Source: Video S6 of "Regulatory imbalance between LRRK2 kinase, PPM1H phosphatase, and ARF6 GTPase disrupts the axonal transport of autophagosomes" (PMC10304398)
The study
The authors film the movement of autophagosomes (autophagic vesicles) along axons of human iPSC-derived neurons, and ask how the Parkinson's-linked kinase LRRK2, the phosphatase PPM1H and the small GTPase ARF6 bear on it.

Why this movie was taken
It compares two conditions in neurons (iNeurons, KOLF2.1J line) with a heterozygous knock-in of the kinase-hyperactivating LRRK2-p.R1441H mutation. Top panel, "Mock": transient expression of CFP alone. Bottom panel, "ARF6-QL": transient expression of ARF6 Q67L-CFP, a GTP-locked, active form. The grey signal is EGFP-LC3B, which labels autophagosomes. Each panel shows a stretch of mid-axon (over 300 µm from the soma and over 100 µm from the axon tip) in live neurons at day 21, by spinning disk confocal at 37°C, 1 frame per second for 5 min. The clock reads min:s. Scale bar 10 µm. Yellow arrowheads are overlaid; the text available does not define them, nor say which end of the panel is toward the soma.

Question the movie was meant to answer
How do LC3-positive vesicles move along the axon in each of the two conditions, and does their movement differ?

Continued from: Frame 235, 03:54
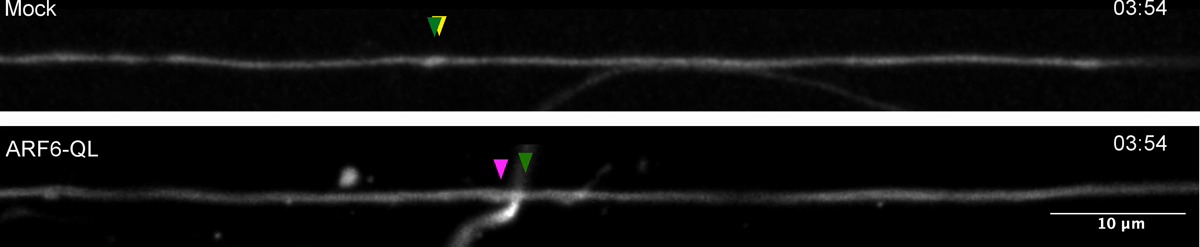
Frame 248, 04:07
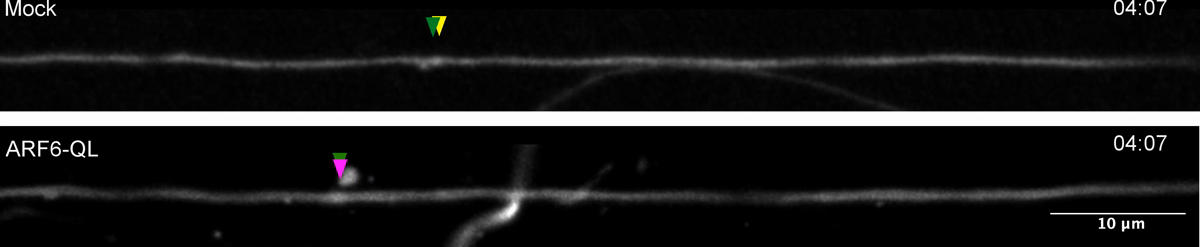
In the ARF6-QL axon, the cargo released beside the crossing neurite settles into a run. A distinct LC3 swelling moves about 12 µm at an uneven 0.6–1.2 µm/s, without reversal, and by 03:56 both arrowheads share it. A broad, dim signal accompanies the brighter spot, as expected if the faint upstream vesicle travels with it, but whether the swelling contains two vesicles is unresolved. A stalled vesicle again begins sustained travel around the time another arrives. Tethering or fusion could let shared motors, probably dynein, pull both, but coincident release remains possible.

In the mock axon, the paired vesicles stay parked, shifting no more than about 0.5 µm, now roughly 36 s after meeting. Their single LC3 spot resolves into two parts about 1 µm apart, seen repeatedly between about 03:56 and 04:07, so they have probably not fused completely. Their joint stop is not a brief pause; a persistent tether, local obstacle or balanced opposing motors would all fit.

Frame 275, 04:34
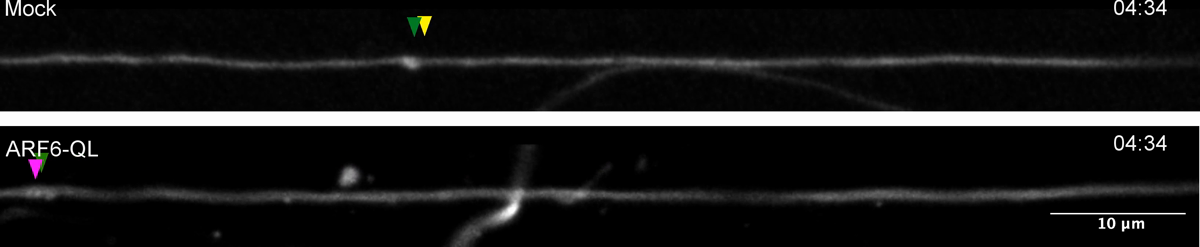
In the ARF6-QL axon, the joined LC3 cargo keeps up a long run, while the mock pair only creeps and parks again. The ARF6-QL cargo covers about 22 µm in 27 s, averaging 0.8 µm/s, with no reversal. It nearly stops twice, for about 4 s each, near 04:14 and 04:26, between bursts of 1.5–2 µm/s, so the engaged motors, probably dynein, may change in number or meet changing load. One LC3 swelling follows the markers, clearest near 04:20 and 04:25. Staying together this far favours a tether or fusion over chance proximity, but two vesicles are never resolved, and a pre-existing LC3 patch confuses the final position.

In the mock axon, the pair shifts about 1–1.5 µm in its usual direction near 04:09, then holds, with two parts still visible about 1 µm apart until about 04:32. The hold is therefore not rigid: a yielding tether or weak, opposed motors fit better than a fixed anchor. Proximity to another vesicle evidently does not guarantee transport.

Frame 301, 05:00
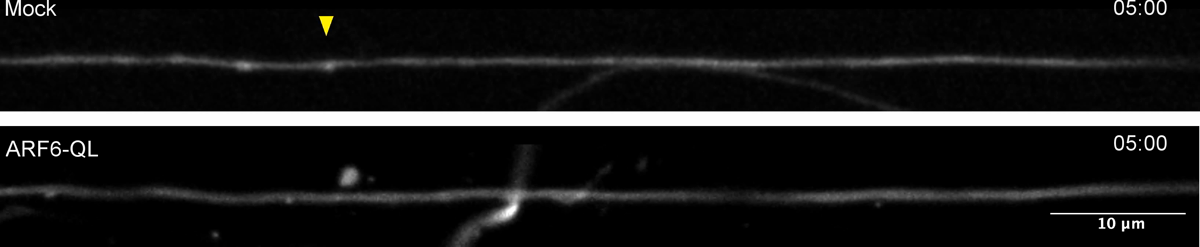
In the mock axon, the two vesicles that had parked together part, which rules out lasting complete fusion. Separate LC3 spots are about 1.5 µm apart by 04:38 and 5 µm by 04:43. The leader pauses at 04:44, and the trailer then runs nearly 5 µm in 3 s and reaches it at about 04:47. For about two seconds their signals overlap; then one vesicle runs on for 5–6 µm, at 0.7–1.5 µm/s, and parks from about 04:55, while the other stays where they met. Either the leader resumed or the trailer passed it; the two spots are too alike to tell, and which is the original is likewise unknown. Their independent bursts, without a long reversal, suggest separately regulated motors after release of a temporary tether or local hold. They end about 6 µm apart.

In the ARF6-QL axon, the joined cargo's markers are gone by 04:38, consistent with it leaving the field; the LC3 patch remains. Overall, ARF6-QL vesicles made longer runs without the mock axon's large reversal, fitting a shift toward dynein, but both conditions paused, and one axon each cannot establish the effect.

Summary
Axonal microtubules form a shared track. From other work, dynein carries autophagosomes toward the soma, kinesin can oppose it, and hyperactive LRRK2 is thought to unbalance the two through JIP4, with ARF6 favouring dynein (PMC12312394). Here EGFP-LC3B vesicles sharing an axon often moved and stopped independently.

In the mock axon, the original vesicle was nearly stalled until 01:15, ran about 12 µm, then parked for about three minutes. A second vesicle entered from the opposite end, reversed around 00:55 after an 11 µm run, and left by 01:18. A third advanced in bursts from 01:36, met the original at 03:31, stayed with it for about a minute, then the two separated from 04:37.

In the ARF6-QL axon, the first vesicle ran nearly 70 µm by 00:55, then stalled. It began creeping at 01:52, faster cargo reached it near 02:12, and both left by about 02:23. A slower vesicle joined an LC3 swelling at a side process at 02:40; both left there near 02:57, were held beside the crossing neurite from 03:02 to 03:52, then ran on as a fainter swelling arrived, and were gone by 04:38.

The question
The movie answers this partly. Mock vesicles moved in short bursts between long stalls (00:00–01:15, 01:28–04:37), and one made large reversals (00:48–01:02). ARF6-QL vesicles nearly all went one net way, with longer, often faster runs (00:12–00:55, 01:44–02:21, 03:54–04:34) and only backward steps of about 1 µm. This fits active ARF6 favouring dynein over kinesin in R1441H neurons. The shared direction matches LC3 runs in the study's wild-type control movies, so it is probably somaward.

The difference is not absolute: ARF6-QL vesicles also stalled (00:55–01:52, 03:02–03:52), an unmarked LC3 swelling sat almost still until about 01:45, and mock vesicles could run. With one axon each, no marked soma and no motor labels, neither effect size nor mechanism is established.

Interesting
1. Meeting another vesicle often preceded a change of speed, but not consistently. In the ARF6-QL axon, a slow, bright vesicle probably took up a run at 01:42 as a dim one reached it and slowed, and held cargo left at 03:52 as a swelling arrived; yet the vesicle met at 02:12 was already creeping, and the pair meeting at 02:40 waited nearly 20 s. In the mock axon, one meeting ended in a joint stop (03:31), another in one vesicle running on (04:47). Arriving cargo might lend motors through tethering or fusion. Confidence is low. Two-colour LC3 and LAMP1 imaging, scored against randomised encounter times, would test this.

2. Vesicles that met did not always fuse lastingly: pairs separated by 01:56 and 04:38, and another travelled as two spots about 1 µm apart (02:15–02:21). This suggests vesicle-specific motor regulation. Confidence is high for separation, low for overtaking, since at 01:44 brightness and width suggest the vesicles kept their order. Photoconverting single vesicles would test it.

3. Vesicles in both axons slowed where thin processes touch or overlap them (mock until 01:15 and near 02:40; ARF6-QL 02:40–02:56 and 03:02–03:52), though others passed. Local organelles, synaptic sites or microtubule ends could favour pausing. Confidence is low, with few events and stops elsewhere too. Mapping pauses against mitochondria, synaptic and EB3 markers would test it.

